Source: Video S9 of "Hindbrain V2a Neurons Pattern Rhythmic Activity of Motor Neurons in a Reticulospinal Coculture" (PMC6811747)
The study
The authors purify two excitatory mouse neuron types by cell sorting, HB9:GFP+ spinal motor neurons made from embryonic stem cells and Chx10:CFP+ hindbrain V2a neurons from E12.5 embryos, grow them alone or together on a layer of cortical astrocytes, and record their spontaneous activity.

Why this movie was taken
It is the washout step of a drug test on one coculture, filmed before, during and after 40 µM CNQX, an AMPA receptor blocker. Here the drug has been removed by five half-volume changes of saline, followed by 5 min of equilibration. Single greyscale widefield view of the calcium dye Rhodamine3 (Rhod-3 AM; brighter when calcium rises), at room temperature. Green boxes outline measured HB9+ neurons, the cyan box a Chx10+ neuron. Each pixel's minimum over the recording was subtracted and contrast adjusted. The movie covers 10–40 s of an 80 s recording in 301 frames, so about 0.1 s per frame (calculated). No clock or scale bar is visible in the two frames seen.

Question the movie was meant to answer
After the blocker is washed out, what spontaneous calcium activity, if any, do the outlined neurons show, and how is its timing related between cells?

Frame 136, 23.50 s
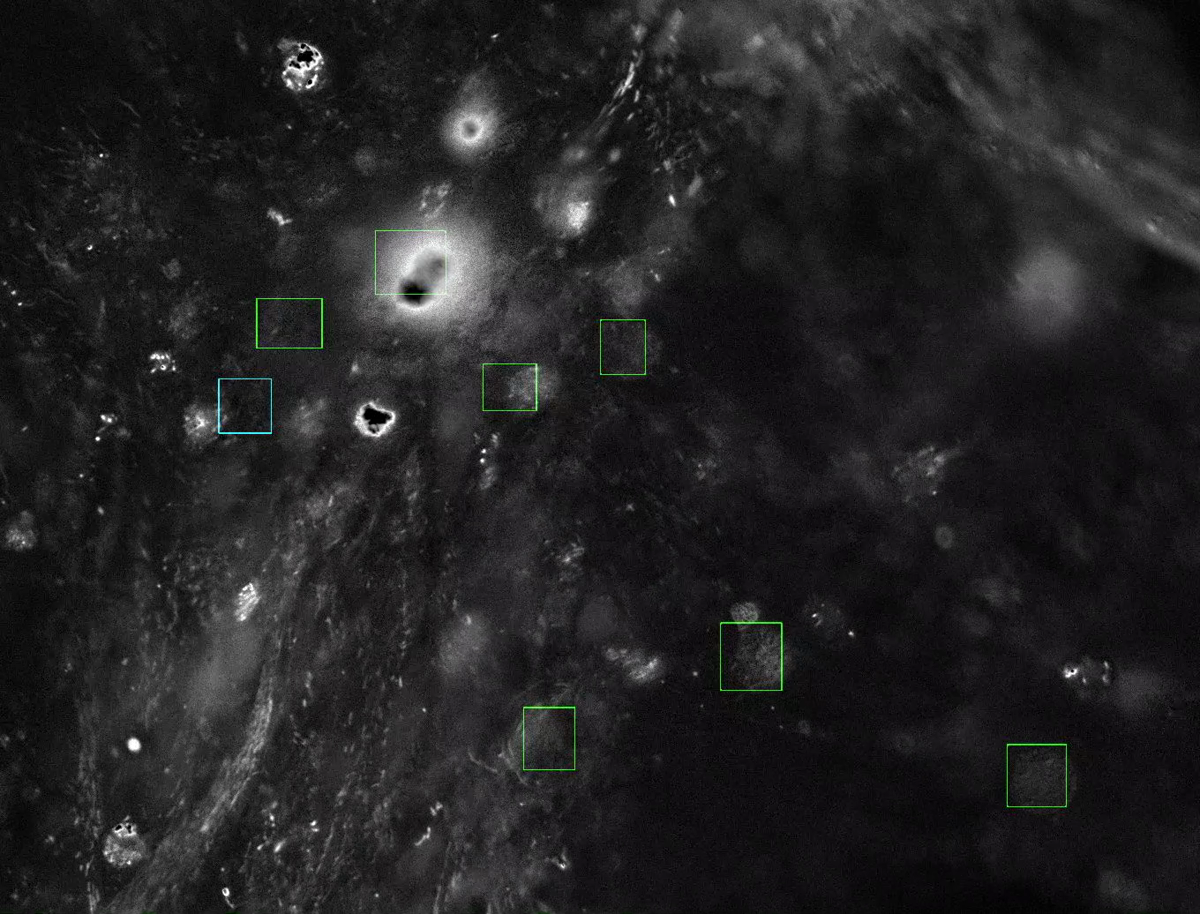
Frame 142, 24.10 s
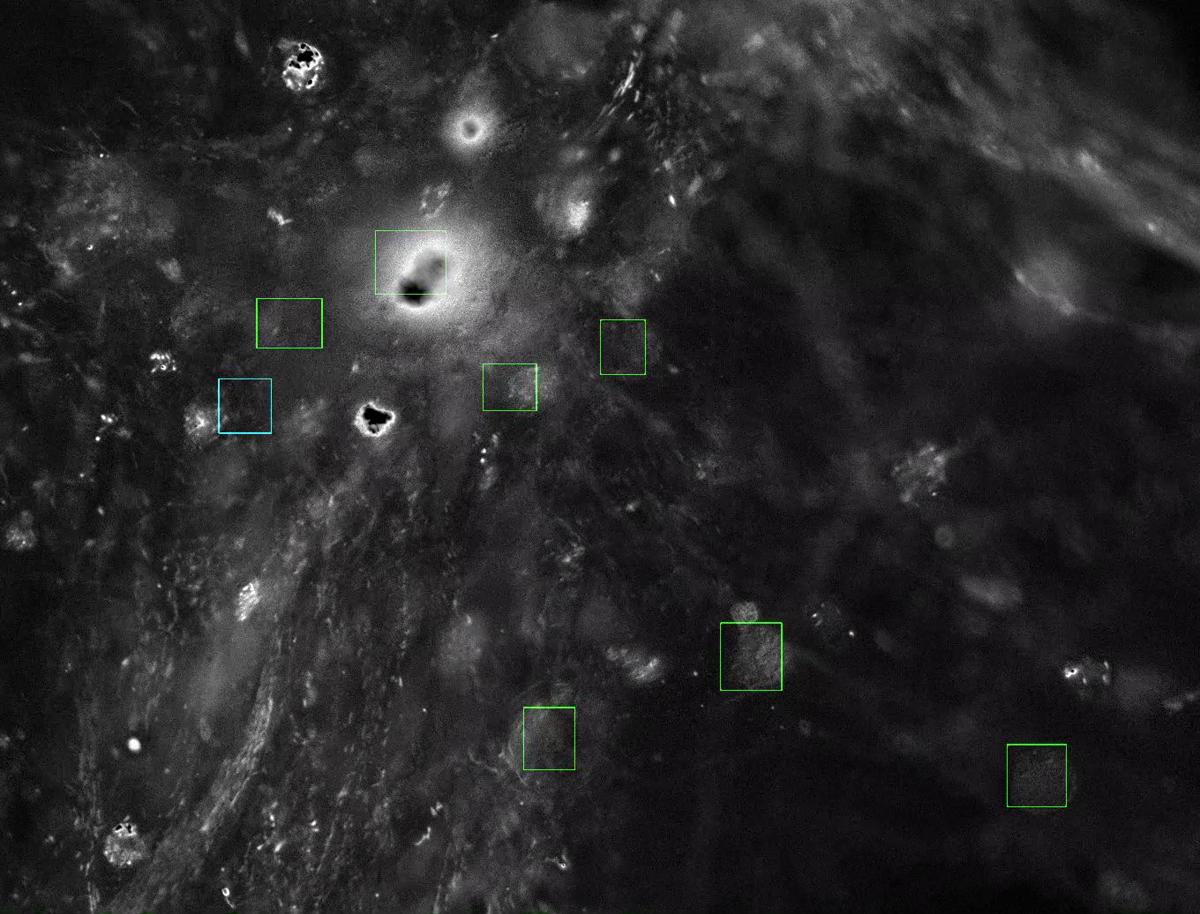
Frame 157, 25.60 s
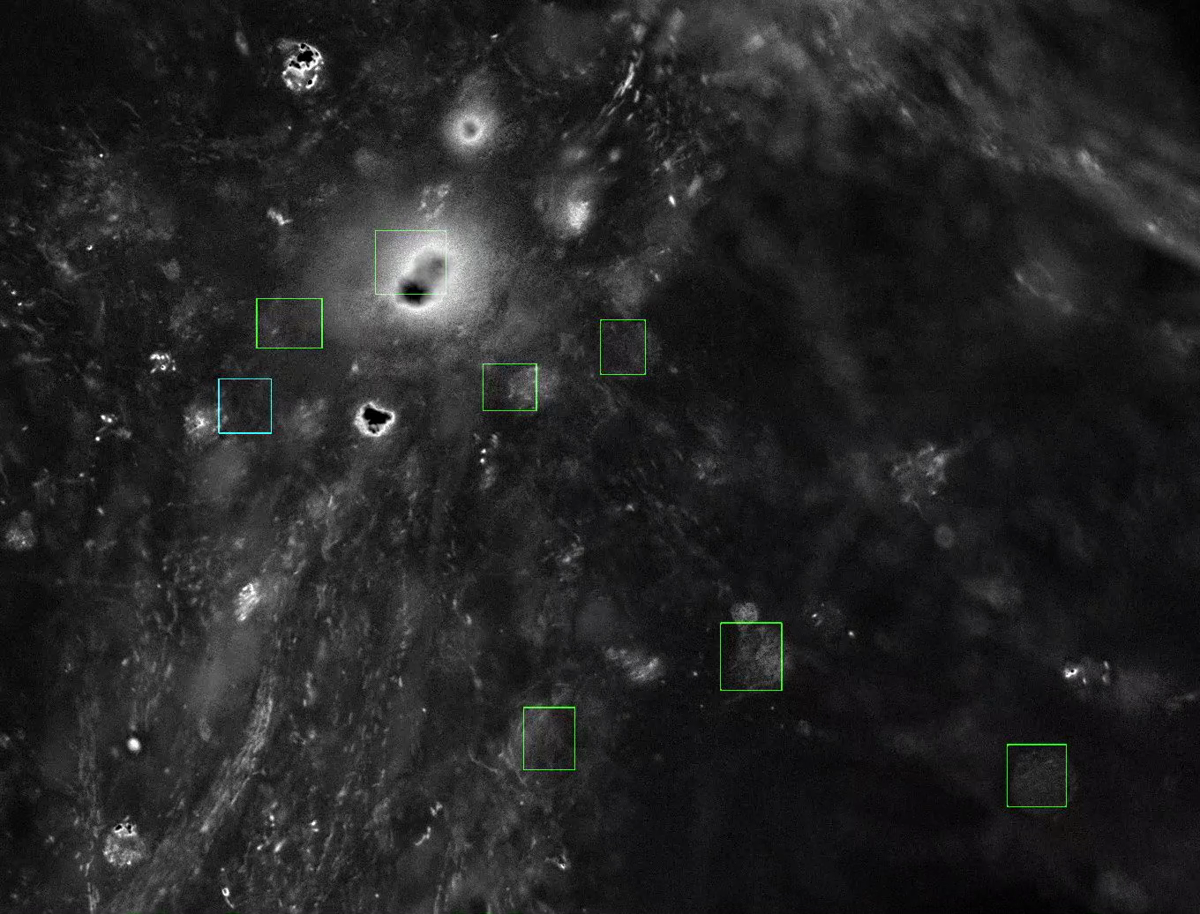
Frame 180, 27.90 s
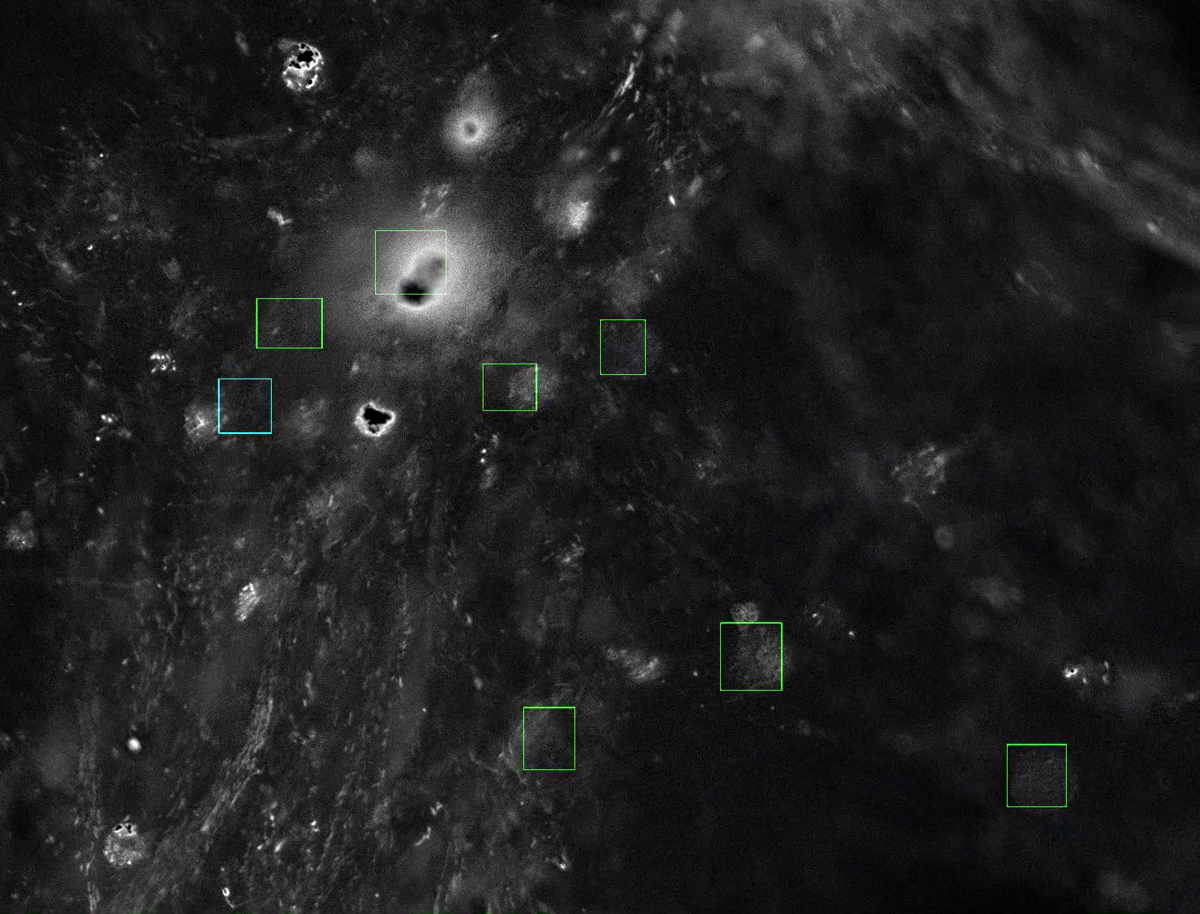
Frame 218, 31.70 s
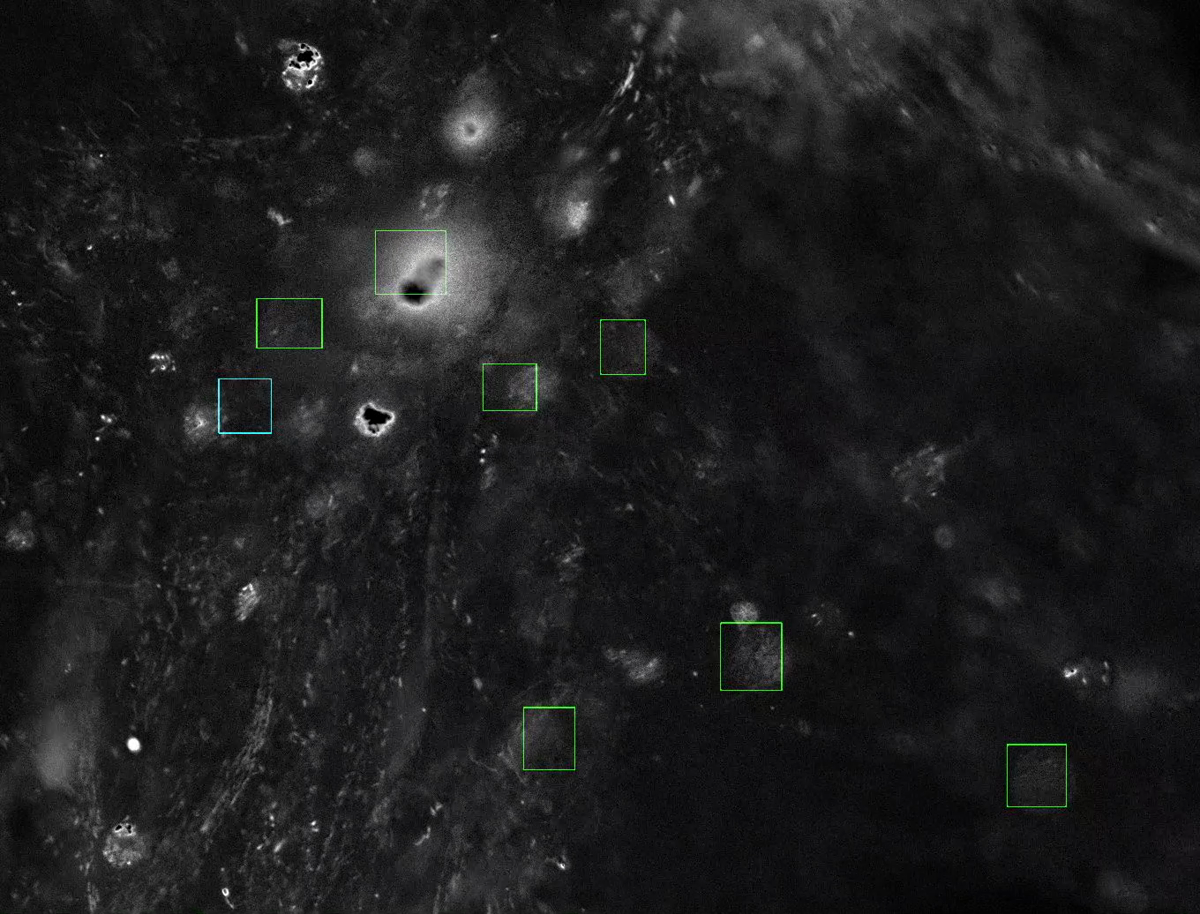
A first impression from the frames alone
A probably glial hub activates twice, each time just before a network burst. Seen: diffuse signal around the uppermost HB9+ neuron starts widening near 22.2 s and again near 34.8 s, about 1.5–2 s before the shared rises near 23.8 and 36.9 s. The broad end of the nearby tapered process also lights before both bursts (near 22.8 and 33.5 s). The gap between hub activations (about 12.6 s) is close to the burst interval. Known: glutamate, ATP or potassium handling by astrocytes can alter neuronal excitability, and neurons can drive glia. Inference: slow glial activity might set or nudge burst timing, or both may follow a shared drive. Against this, the first burst has no visible hub activation before it, and many glial events are followed by no burst. Two coincidences in 30 s could be chance.

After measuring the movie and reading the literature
Glial flashes before bursts may be chance
In a dish of motor and hindbrain neurons on astrocytes, one tapered, probably glial cell brightened slowly before two of three network bursts, but with uneven lead times, and such flashes in four movies were not reliably tied to bursts.

First, what cannot be tested: no glial marker, glial block or TTX was used, and only 30 s of the 80 s recording is published. Glial identity and any causal role are therefore inference.

The three bursts, at about 11.7, 23.65 and 36.8 s, are shared by the outlined neurons and match Figure 5J. Between them, slow brightenings spread through bodies and processes. One tapered, probably glial process brightens before 2 of 3 bursts: its broad end rises at 22.42 s and 32.80 s, each time spreading down its shaft.

The 'hub', though, is not one unit. The first time, a ring around the dark-centred body brightens as well; the second time the ring's left side falls, and a neighbouring body to the upper right brightens instead. The tapered cell's interval is 10.4 s, unlike the burst intervals, and its leads are 1.2 and 4.0 s. The first burst, at least as large, follows no hub rise in the stretch available, 10.7-11.4 s. Burst latency in the hub equals that elsewhere in 3 of 3 bursts at 0.1 s resolution, although the earliest tiles of bursts 2 and 3 centre near it, probably because sites there were already rising.

Is the timing chance? In this movie 11 of 30 slow-event onsets fall within 4 s before a burst, against 9.4±1.7 expected, and 2 of 30 within 2 s against 3.2±1.5. Pooled over four bursting movies, the count leans the other way from my reading: 62 of 161 within 4 s against 50.1±6.0 (p 0.025, uncorrected). It fades to p 0.09 when 5 s after each burst, where decay can hide onsets, is masked, and to p 0.17 when the last 1.6 s before bursts is masked too. At 3 s there is no excess (38/161 vs 33.9). V6 and V5 each lean at 2 s (p 0.05 and 0.07); V6's lean vanishes with the strict mask. So a weak link is neither shown nor excluded.

Slow events do not need network bursts: one occurs under CNQX in another field, and 10 were detected in glia alone, where the authors report slow calcium waves without electrical excitation on MEAs. In preBötzinger slices, astrocyte calcium signals were likewise not phase-locked to the rhythm (PMC3198395); in vivo, astrocyte synchronization can precede neuronal build-up (PMC5519671).

Verdict: the rises are real; a hub that activates twice and sets burst timing is not supported; independent glial activity is the likeliest account.

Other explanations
Glia set or nudge burst timing (about 10%): for, two of three bursts follow a rise, pooled 4 s excess p 0.025; against, no hub rise seen before burst 1, leads 1.2 and 4.0 s, equal burst latency, excess not robust. 
Shared slow drive, or glia answering sparse pre-burst firing (about 12%): for, the same pooled excess, and 2 s excesses in V6 (11/72 vs 5.7, p 0.05) and V5 (5/24 vs 2.7, p 0.07); against, no 2 s excess in the main movie or V7, and the V6 excess vanishes (2/50 vs 2.1) when the last 1.6 s is masked, as expected if early burst ramp leaks in. 
Out-of-focus neuron (about 6%): for, widefield blur, no marker; against, rises over seconds that spread along a shaft. 
Focus, display or compression artefact (about 2%): against, local, directional rises; regular frame-difference peaks about every 3 s look like video keyframes and do not make slow rises.

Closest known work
Nearest opened: PMC3198395 (passages), preBötzinger slices; spontaneous calcium signals in up to 20% of astrocytes, not phase-locked to the neuronal rhythm. Same: spontaneous probable glial events not reliably tied to a rhythm. Differs: identified astrocytes, many more cells, signals often confined to one astrocyte; here they spread to neighbours. Left as new: only that such events are visible in this V2a/motor neuron coculture, with a weak, unproved pre-burst lean. 
PMC6811747 (source, opened): slow astrocyte calcium waves in the same feeder type; burst timing not tested. 
PMC5519671 (passages opened): extensive astrocyte synchronization precedes spatial build-up of neuronal synchrony in vivo, though transients show no time lag. 
PMC10471608, PMC8153059, PMC11067005: search titles and openings only, not opened; astrocyte effects on sighs, synchronous bursting and burst frequency.

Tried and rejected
Hub as one repeating unit: rejected. Interval matching bursts: rejected, 10.4 vs 11.95 and 13.1 s. Hub as burst initiation site: no support, latencies equal within 0.1 s, though earliest tiles in bursts 2 and 3 centre near it. Field-wide pre-burst excess: absent in this movie alone; pooled 4 s excess p 0.025 not robust. V7's 5 s excess in a check (29/38 vs 22.3, p 0.02) included many clip-start onsets; with those removed only 2-4 s windows were re-tested (4 s: 18/32 vs 14.5, p 0.22). First onset map blank for 10.2-11.3 s from an indexing error, redone. V8 counts are not comparable (other field, scaling and threshold). The slow-event filter barely changes the counts (155 of 161 kept), so it does not prove that events are glial.

